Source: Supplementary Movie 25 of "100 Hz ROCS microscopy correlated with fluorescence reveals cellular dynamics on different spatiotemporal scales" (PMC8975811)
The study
The authors develop rotating coherent scattering (ROCS) microscopy, a fast label-free laser-scattering method that can run alongside fluorescence, and apply it to several kinds of living cells. One part concerns virus-sized particles at J774 mouse macrophages.

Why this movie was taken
It is an imaging control. Unlabelled cells (J774 from context; the movie's legend does not name them) were given fluorescent 120 nm polystyrene particles. A small region (ROI 3) was recorded with ROCS at 100 Hz (grey; light scattered by both particles and cell structures) and with evanescent-field fluorescence (TIR-F) at 2 Hz (particles only), which appears as flashes; the colour tint in some frames is probably this fluorescence. Right: the image. Left: apparently the same field after edge enhancement, so bright spots become rings; this is not stated for this movie. The printed clock runs from 0.00 to 7.95 s over 160 frames, about 0.05 s per frame, so not every 100 Hz frame seems to be shown. Scale bar 2 µm.

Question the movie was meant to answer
How do the particles appear in each imaging mode against the cell background, and how does each behave over time?

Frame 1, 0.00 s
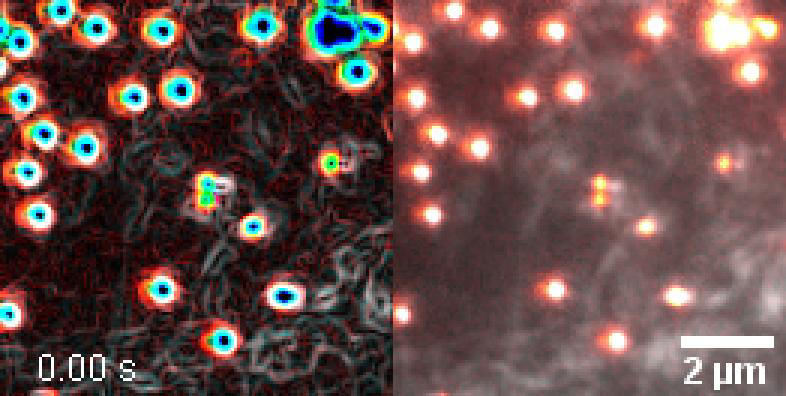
A macrophage meeting virus-sized particles is the system here. The cell (J774 from context) lies against the glass, its membrane backed by an actin cortex that builds ruffles and filopodia. A 120 nm polystyrene bead, jostled by thermal motion, can strike this membrane, bind, drift with it or be internalised; beads on bare glass may simply stick. Macrophages are known to bind such beads through scavenger and other receptors, but bead motion alone will not identify the receptor or prove uptake. The experiment asks which bright scatterers are beads, since membrane folds and organelles scatter too, and then how freely each bead moves.

At the start, some twenty beads or small groups already lie within the evanescent field, so they are close to the glass. Most give compact fluorescence coinciding with strong scattering, and a much brighter patch is probably an aggregate. Three central and right-hand fluorescent spots, two of them only about 0.3 µm apart, are weaker and have scattering up to about 0.25 µm to one side, perhaps from interference with nearby cell structure. A still dimmer spot, about 0.65 µm from a bead near the upper edge, has no compact scattering at all; that bead may sit higher, on or inside the cell. Unlabelled cell material forms faint strands and a denser, folded-looking network at the lower right, probably ruffled membrane or cortex. Which beads are held cannot be judged from one frame.

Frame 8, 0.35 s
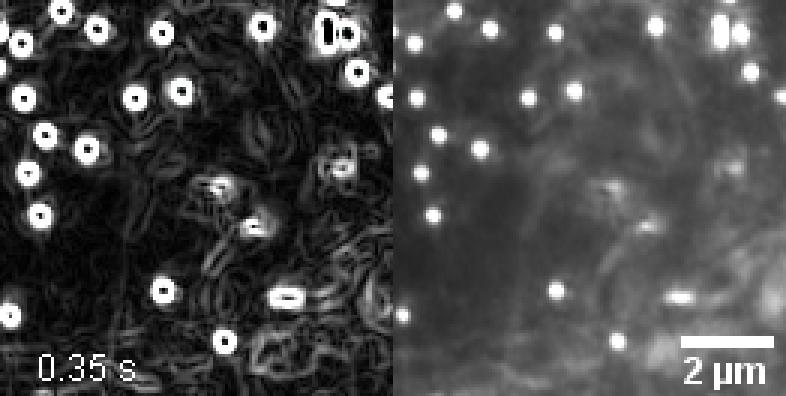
Most of these beads are held, not diffusing. A free 120 nm bead in water should wander roughly 0.8 µm in 0.05 s, yet nearly all stay within about 0.1 µm of where they started; one in the upper-left group shifts left by about that much and returns, as a loosely tethered bead might. The scattering cannot say whether membrane or glass holds them.

At least one bead moves freely. At 0.00–0.10 s fluorescence marks a bead just beside the aggregate; by 0.15 s the scattering there has left, and a streak joins the aggregate to the bead below it. At 0.20 s a scatterer lies about 0.3 µm beyond that bead, vanishes, is seen faintly farther off at 0.30 s and brightly at the edge by 0.35 s. One bead diffusing past, in and out of focus, fits all of this, though several could contribute.

With the fluorescence off, the aggregate resolves into an elongated scatterer and a neighbour, so probably only a few beads. The central pair and the weak right-hand spot leave diffuse, changing scattering, perhaps beads interfering with each other or with moving membrane. The lower-right network keeps its broad pattern, so larger cell structures barely rearrange in 0.35 s.

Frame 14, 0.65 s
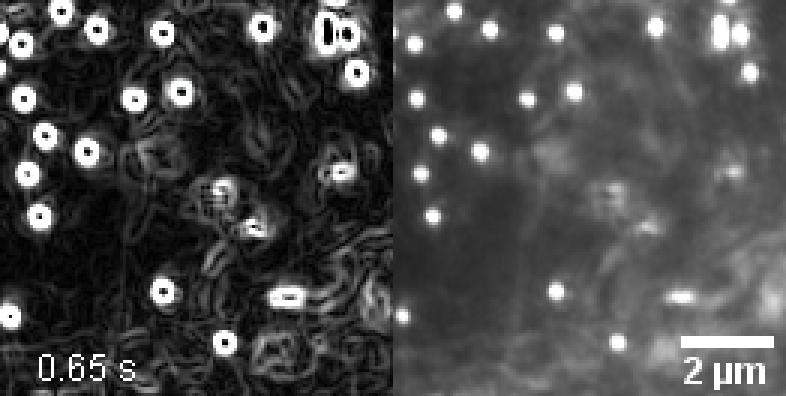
Thermal motion still separates held from mobile beads: nearly all bright beads jitter by no more than about 0.1 µm, while the scatterer last seen at the right edge is gone by 0.40 s, as expected of a free one.

A second fluorescence exposure, shown from 0.50 to 0.60 s, again places the weak central pair about 0.3 µm apart, although their scattering forms only a diffuse, changing patch. These are therefore probably two held beads, so close that their light interferes with each other's or with that of nearby cell structure. They may lie slightly higher in the evanescent field. The lower-right network gives no comparable bead-like fluorescence, supporting membrane or cortex.

New fluorescence appears about 0.6 µm beside one left-central bead, without compact scattering. By 0.60–0.65 s a diffuse scatterer forms farther out, roughly 1.4 µm from that bead. A mobile, out-of-focus bead could produce both, but the fluorescence image is not refreshed fast enough to link them; a moving vesicle or membrane fold could explain the scattering.

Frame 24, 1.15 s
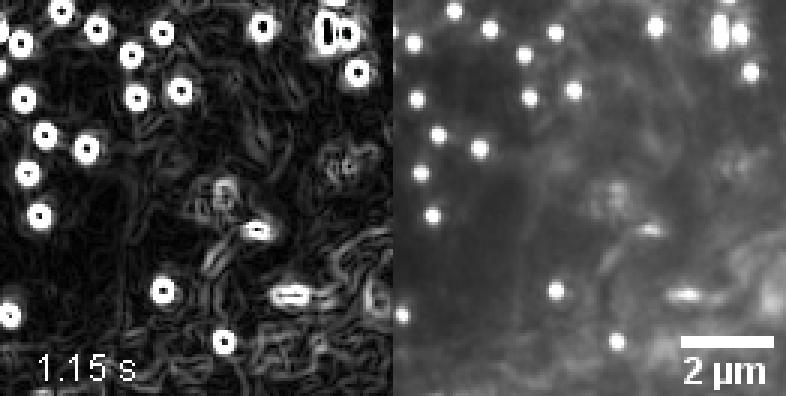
A bead has probably just been captured. Where there was nothing at 0.80 s, a scatterer appears at the upper left at 0.85 s, steps about 0.3 µm, and by 0.90 s lies compact and bright between two resident beads; fluorescence at 1.00–1.10 s identifies it as a bead. It is still there at 1.15 s, having shifted only about 0.1–0.15 µm, far less than free diffusion would allow, so something restrains it. A membrane receptor or filopodium could do so, but so could adhesion to glass; a quarter of a second is also too short to call the attachment permanent.

The diffuse scatterer seen at 0.65 s is gone by 0.75 s, when another appears about 0.6 µm from the landing site. Both could be this bead descending into focus, which would favour the mobile-bead reading, but the link is unproven.

The central pair fluoresces unchanged, still about 0.3 µm apart. The weak right-hand bead's scattering turns diffuse by 1.15 s, after its fluorescence was still present, so interference or a height change is likelier than departure.

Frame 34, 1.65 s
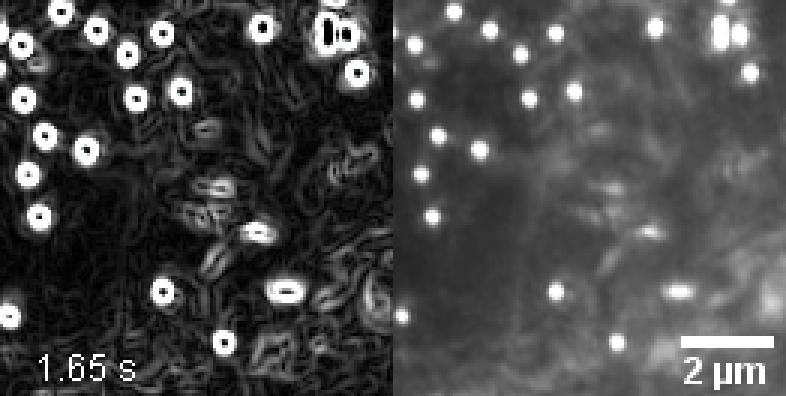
The newly arrived upper-left bead stays restrained, which strengthens the capture reading. About 0.75 s after it first appeared it is still between its two neighbours, wandering within roughly 0.15 µm, when a free bead would have spread several micrometres. Fluorescence at 1.50–1.60 s again confirms it as a bead. That jitter suggests a compliant link, but whether membrane or glass holds it remains open.

A mobile bead visits the far left of the upper group. A scatterer enters at the nearby edge at 1.40 s, and the 1.50–1.60 s exposure shows strong extra fluorescence beside the leftmost resident, which no other exposure so far has shown there. The faint scatterer about 0.4 µm from that resident at 1.65 s is therefore probably this bead leaving focus. Another faint scatterer, above the central pair, stays unidentified.

The central pair has begun to part: the fluorescent spots are now about 0.4 µm apart, and their single diffuse patch of scattering separates into two streaks. The elongated lower-right bead moves too, its fluorescence and scattering both shifting by about 0.1–0.15 µm. The weak right-hand bead persists while its scattering stays diffuse.

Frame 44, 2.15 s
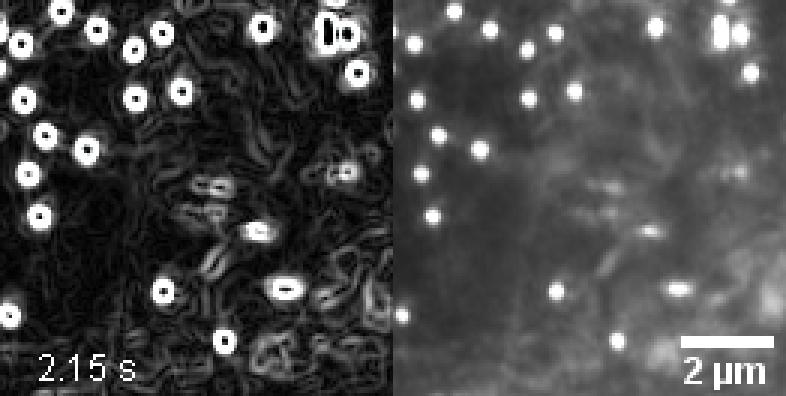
The beads still sort into held and mobile. The bead captured at the upper left remains restrained about 1.25 s after arrival, moving within roughly 0.2 µm between its neighbours. Fluorescence at 2.00–2.10 s confirms it, but the tether could still be membrane or glass.

The same exposure shows an additional bead about 0.5 µm from the lowest bead in the left-hand column. Its smeared tail suggests movement during exposure; scattering turns diffuse there at 2.05 s, becomes compact about 0.35 µm from the fluorescence at 2.10 s, and is gone by 2.15 s. This was a brief thermal encounter without capture.

The central pair keeps parting: its lower member has moved about 0.15 µm, so the spots now lie about 0.55 µm apart, and their scattering stays split into two streaks. Two beads on separate, yielding supports would do this, and their changing distance probably explains why their scattering changes.

The lower-right scatterer becomes compact by 1.80 s, lies about 0.2 µm to the left of its 1.40 s position, then lengthens again by 2.15 s. Its fluorescence has shifted the same way, so the bead itself moved; such quick reversal suits a flexible tether.

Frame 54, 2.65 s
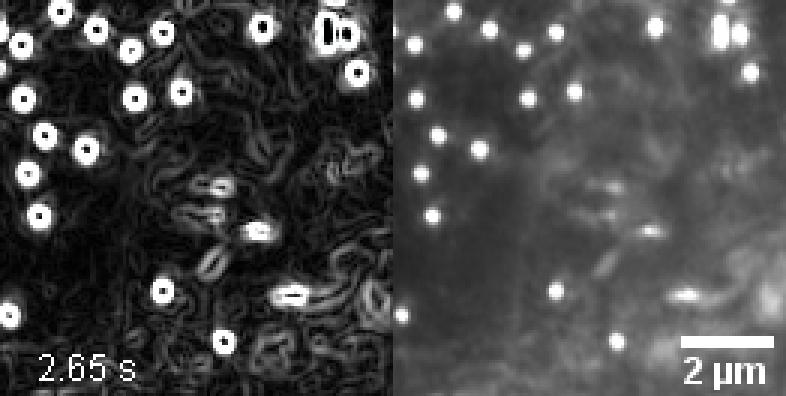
Brief encounters still end without capture. At 2.30 s a bright scatterer appears about 1.4 µm to the left of the lower central bead, absent at 2.25 s; at 2.35 s a dimmer, blurred one lies about 0.75 µm away, and by 2.40 s nothing remains. That step and fading suit a freely diffusing bead rising out of focus, though no exposure coincided to identify it. At 2.50–2.60 s weak fluorescence lies between two held beads at the far left without compact scattering, probably another bead passing out of focus.

The bead captured at the upper left remains restrained about 1.75 s after arrival, its excursions still under about 0.2 µm. The beads on the texture-poor left side barely move.

The lower-right bead swings back by about 0.2 µm by 2.25 s, its fluorescence following, to roughly where it lay before its excursion. This reversal again suggests a tether, not remodelling, although a curved cell contour becomes clearer beside it. The central pair is now about 0.6 µm apart. The oblique, rod-like scatterer below it gives no bead fluorescence, so it is probably a membrane fold or organelle.

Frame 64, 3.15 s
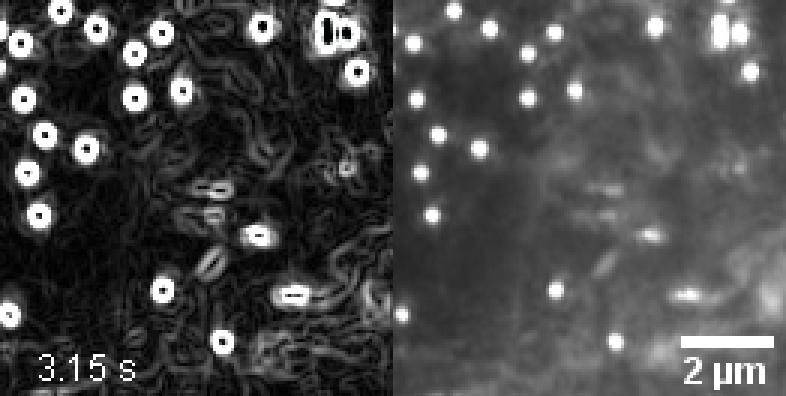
The captured upper-left bead is still held, but more loosely than its neighbours. It jitters by about 0.1 µm, looks stretched sideways at 2.75 s as if moving during the exposure, and at 3.00–3.10 s its fluorescence is smeared to one side while its neighbours' stays compact. That fits a short, flexible tether about 2.25 s after arrival, with no net transport.

Beads lying among cell structure behave differently: they are being carried slowly. Since the start, the dim fluorescent spot near the upper edge and the elongated bead just right of the central pair have each moved about 0.15–0.2 µm, both away from the upper beads, at roughly 0.05 µm/s. A curved contour above the pair and the rod-like fold have slid a similar distance in a broadly similar direction. Beads on the texture-poor left side and the lower-right folds have stayed within about 0.03 µm, so this is not stage drift. Cortical actin flow carrying membrane and attached beads would fit; flow and bound virus moved at about 2 µm/min on HeLa protrusions [PMC2518865], slightly slower than here.

The weak right-hand bead still fluoresces and shows a small compact scatterer at 3.15 s. No new capture is visible.

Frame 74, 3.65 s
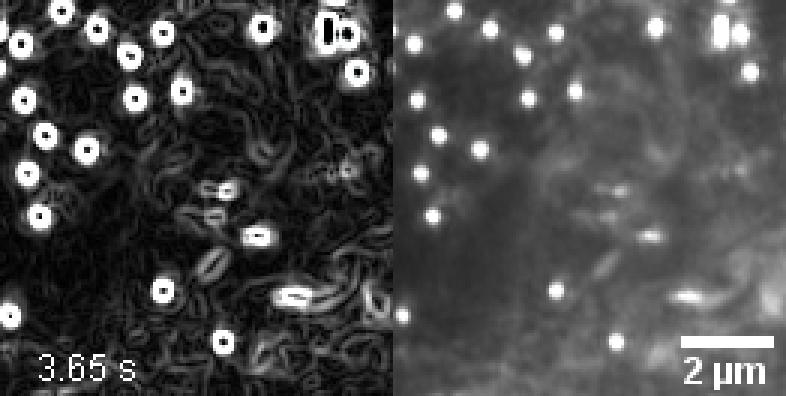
Mobile beads probably make two brief visits at once. Beside the left-hand column, fluorescence at 3.50 s appears about 0.5 µm below the lowest bead, without compact scattering, while a faint scatterer enters at the nearby edge; by 3.55 s this is a bright streak about 1 µm from that bead. It is gone at 3.60 s, and at 3.65 s diffuse scattering lies on that bead's other side. One out-of-focus bead could explain all three, as could several. At the right, the same exposure shows extra fluorescence against the bead below the aggregate, and at 3.60 s a scatterer flashes about 0.5 µm from it, then is gone by 3.65 s. A bead has passed near each of these residents before without staying, so contact seldom leads to capture.

The captured upper-left bead, now about 2.75 s after arrival, jitters back and forth by up to about 0.15 µm, sometimes looking stretched, with no net drift. That still suggests a flexible tether, not transport.

The central pair stays about 0.55 µm apart, its scattering in two streaks. At the lower right, curved contours strengthen beside the elongated scatterer, consistent with membrane or cortex shifting around a held bead, or with a small height change.

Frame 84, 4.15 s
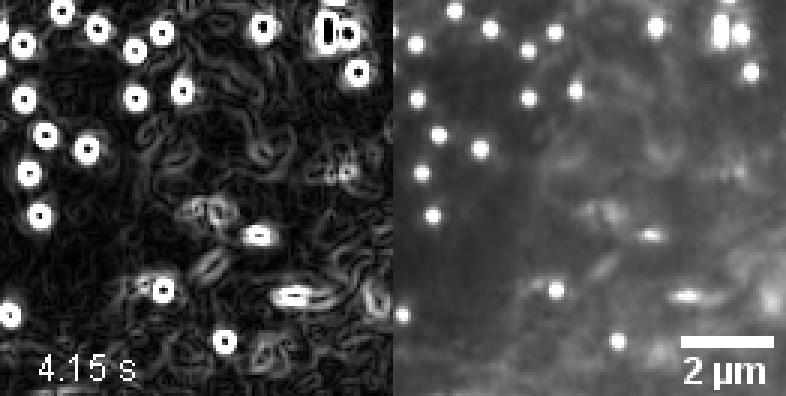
A mobile bead approaches the lower central bead, with firm identification. Diffuse scattering flickers beside the lowest left-hand bead at 3.70–3.95 s, perhaps the same bead out of focus. At 4.00 s bead fluorescence appears about 1 µm to the left of the lower central bead, where nothing stood out at 3.90 s. By 4.05 s a bright streak of scattering sits within about 0.4 µm of that fluorescence, and at 4.15 s diffuse scattering lies close beside the held bead. One bead wandering in three dimensions fits this best. Its freedom near the glass implies fluid there; with so little cell texture around it, this is probably bare glass or a gap beneath the cell.

The central pair closes up again. Its upper member has moved about 0.2 µm, bringing the fluorescent spots from about 0.55 to 0.35 µm apart, and from about 3.90 s their two streaks of scattering merge into one diffuse patch, as when they were last this close. So the pair's scattering follows its separation, and at least the upper bead is loosely held.

The bead captured at the upper left, about 3.25 s after arrival, swings roughly 0.15 µm back and forth, still as if flexibly tethered. The broad lower-right folds persist.

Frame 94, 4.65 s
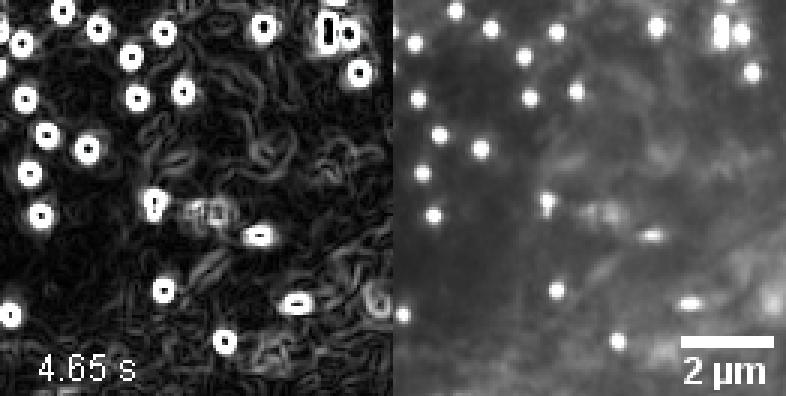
A mobile bead lingers near the lower central bead, probably the one that arrived at 4.00 s. By 4.20 s it is a compact scatterer about 0.5 µm from that bead, and it moves less than 0.1 µm per frame until 4.30 s, suggesting a short-lived contact with membrane or glass, or just a chance pause. By 4.40 s only diffuse scattering remains nearby. It reappears at 4.45 s and jumps about 0.5 µm between 4.50 and 4.55 s, where its scattering coincides with bead fluorescence. By 4.65 s it has moved about 0.5 µm more and looks stretched, so it is not captured. Such steps are what Brownian motion slowed near a surface would produce.

The bead captured at the upper left, 3.75 s after arrival, again swings about 0.15 µm, as if tethered. The lower-right bead-associated scatterer shortens and shifts about 0.15 µm, its fluorescence with it, as its neighbouring contour fades, perhaps through membrane movement. The central pair stays close, about 0.35 µm apart, with its scattering still merged; the mobile bead's fluorescence now lies right beside it, yet the pair does not capture it. The weak right-hand bead still fluoresces.

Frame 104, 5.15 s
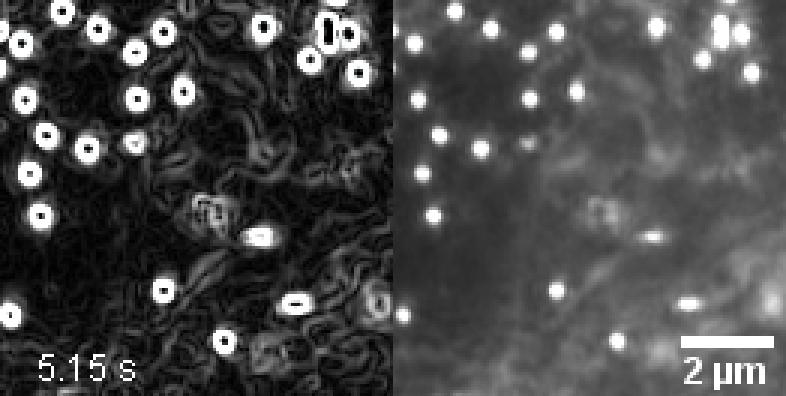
A free bead explores the fluid over the surface and leaves without being captured. The mobile bead from 4.65 s is probably the scatterer that travels about 1 µm by 4.75 s, then another 0.5 µm by 4.80 s, where it fades. Those steps approach free diffusion in water, so any surface drag or contact is now weak. By 4.90 s it is gone, and no fluorescence marks its last position at 5.00 s, so it had probably risen out of the evanescent field or drifted away. The faint scatterer near that spot at 5.15 s may be its return, or another bead's arrival.

A second bead arrives beside the upper-right aggregate: absent at 4.95 s, it is bright at 5.00 s, moves about 0.4 µm to the aggregate's edge, and lies within about 0.2 µm of there at 5.15 s. The aggregate's fluorescence, steady in every earlier exposure, now bulges toward it and covers nearly half as much area again, so the newcomer is a bead. It lingers, but capture is unproven.

The captured upper-left bead still swings about 0.15 µm. The central pair stays close and its scattering merged. The cell's contours keep their broad pattern.

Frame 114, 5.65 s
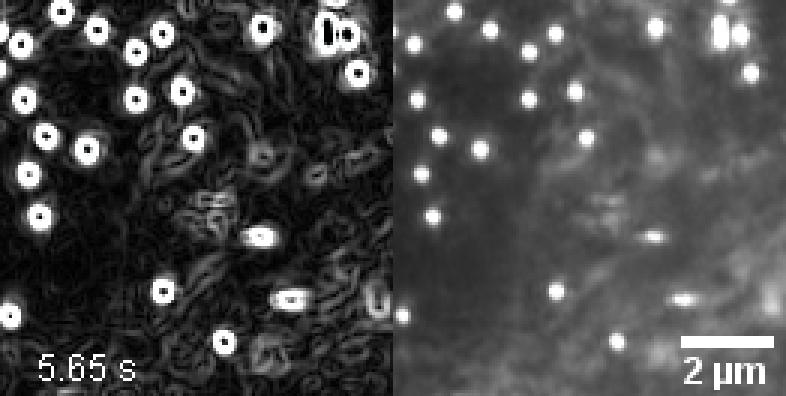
A second capture may be starting beside the upper-left group. The faint scatterer from 5.15 s now brightens while moving about 0.5 µm by 5.25 s, barely shifts by 5.30 s, then covers roughly another 0.9 µm by 5.50 s, where coincident fluorescence identifies it as a bead. Its following steps are only about 0.1 µm by 5.55 s and 0.15 µm by 5.65 s. Its change from irregular to bright and compact suggests descent into focus and slowing near a surface or by a bond. Faint cell strands nearby make membrane plausible, but earlier pauses ended in release, so 0.15 s cannot establish capture.

The bead beside the upper-right aggregate escapes: it looks stretched at 5.25 s and is gone from there by 5.30 s, about 0.3 s after arriving, and by 5.50 s the aggregate's fluorescence has its usual outline again.

The central pair parts once more, its upper member moving about 0.2 µm, so the spots go from about 0.3 to 0.5 µm apart while their merged scattering splits back into streaks. This reversible opening and closing suits two beads on yielding tethers, or on a flexing membrane, better than interference alone. The earlier captured bead remains loosely tethered.

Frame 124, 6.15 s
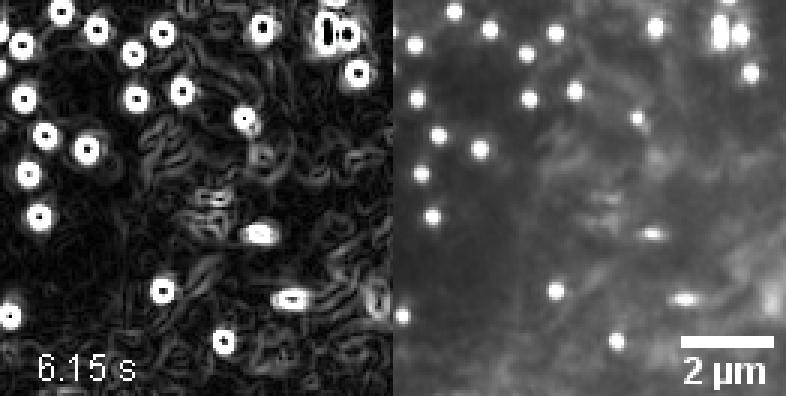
The bead that stopped beside the upper-left group was bound, but only briefly. From 5.65 to 5.90 s it moves less than about 0.05 µm, steadier than the flexibly tethered bead nearby, so its roughly 0.4 s stay was more than a chance pause in free diffusion. It then escapes, moving about 0.4 µm in each of the next three intervals: first toward the central pair by 5.95 s, then back up and away by 6.00 s and 6.05 s, where it coincides with bead fluorescence. By 6.15 s it has gone only about 0.3 µm more.

These changes of direction, at 8–9 µm/s, are too fast and too erratic for motor or actin-driven transport, so release into hindered diffusion is likelier than the cell pulling the bead. Probably one or a few weak bonds broke, to membrane or glass. Faint strands remain broadly in place at the vacated site, supporting cell structure there. The bead now lies beside a curved contour, perhaps encountering the cell again.

The earlier captured bead still jitters by about 0.1 µm, so attachment lifetimes differ widely. The elongated bead just right of the central pair, carried slowly until now, slips back about 0.1 µm by 5.80 s, as if a strained link relaxed.

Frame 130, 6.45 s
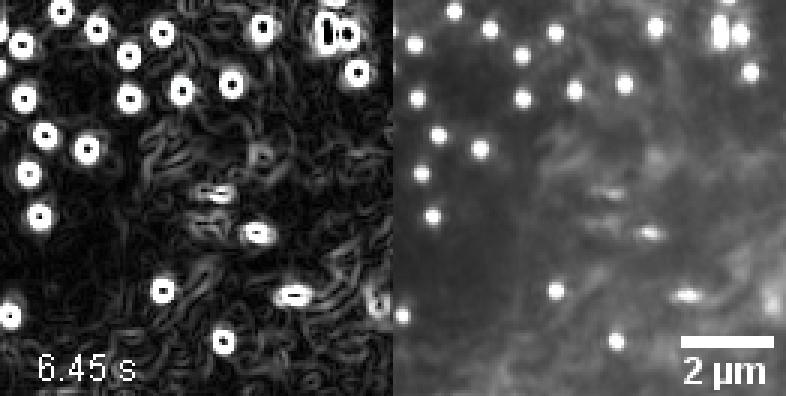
The freed bead leaves the curved contour without binding there, then stops about 0.7 µm away, as a new right-hand end to the row of two held beads in the upper group; no bead lay there before. With nothing left at the old site, the compact scatterer at 6.20 s, roughly 0.6 µm from its last position, is probably the same bead, though no fluorescence exposure falls in this interval to confirm it. Its steps then drop to about 0.25 µm by 6.25 s and at most 0.1 µm thereafter. That abrupt loss of freedom, lasting 0.2 s so far, favours rebinding over a diffusive pause. Its new site is about 1.25 µm from its first, so weak, reversible contacts could let a virus-sized particle sample several places near the surface; but its last bond broke after about 0.4 s, and glass remains a possible partner.

The contour it left keeps its shape, supporting cell structure rather than bead-generated interference. In the upper-left group, two neighbouring beads shift by 0.1–0.15 µm at different times, so they move on separate tethers, not on a shared, sliding patch of membrane. The lower-right folds barely change.

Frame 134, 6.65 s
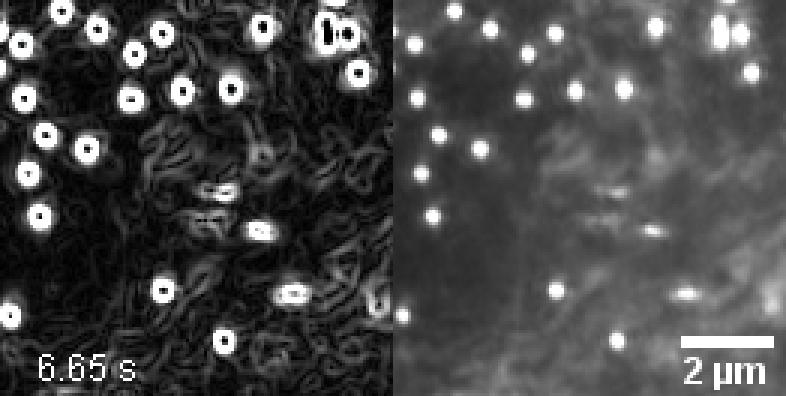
The freed bead has probably rebound. Fluorescence at 6.50 s confirms that the scatterer now ending the upper row is a bead, and it is still there at 6.65 s. Its stay now matches the roughly 0.4 s that ended in its last release, so a lasting bond is still unproven.

It is not rigidly fixed: it swings about 0.15 µm toward its neighbour at 6.50 s and is back by 6.55 s, as a bead on a short tether would. Its fluorescence is broad and unusually bright, covering about 1.7 times the area it did at 5.50 and 6.00 s, and extends toward the side it swung to. Motion during the exposure would broaden it, and lying closer to the glass would brighten it, but a second bead beside it is also possible, although the scattering is single.

The earlier captured bead swings about 0.1 µm, still flexibly tethered. The central pair is about 0.65 µm apart. Around the weak right-hand bead, which fluoresces without compact scattering, curved contours strengthen by 6.65 s; membrane or cortex may be moving there, or changing height slightly. The lower-right folds keep their broad pattern.

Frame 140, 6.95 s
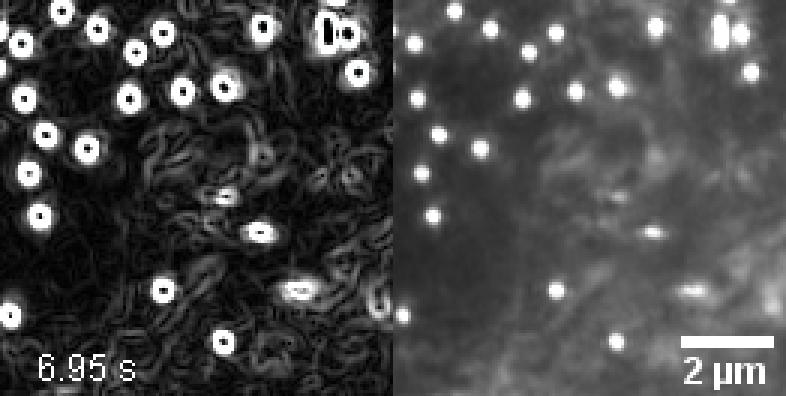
The freed bead's second attachment now looks more lasting than its first: it has stayed about 0.7 s at the end of the upper row, against roughly 0.4 s before. That favours rebinding over a pause, but whether membrane or glass holds it is still open.

This attachment is also more flexible. The bead stays within about 0.1 µm until 6.80 s, then steps roughly 0.15 µm toward its neighbour by 6.85 s and remains displaced, whereas at its first site it moved less than 0.05 µm. A longer or single-bond tether would allow this. A diffuse flare appears on the side it left and persists to 6.95 s. A second, out-of-focus bead pressing or passing nearby would fit, but so would this bead tilting on its tether to another height; no exposure falls in this interval.

The earlier captured bead still swings by about 0.1 µm. One of the central pair loses its compact-edged scattering by 6.95 s, and two small scatterers reappear by the weak right-hand bead, probably interference again. The larger contours persist, so the cell surface itself changes little.

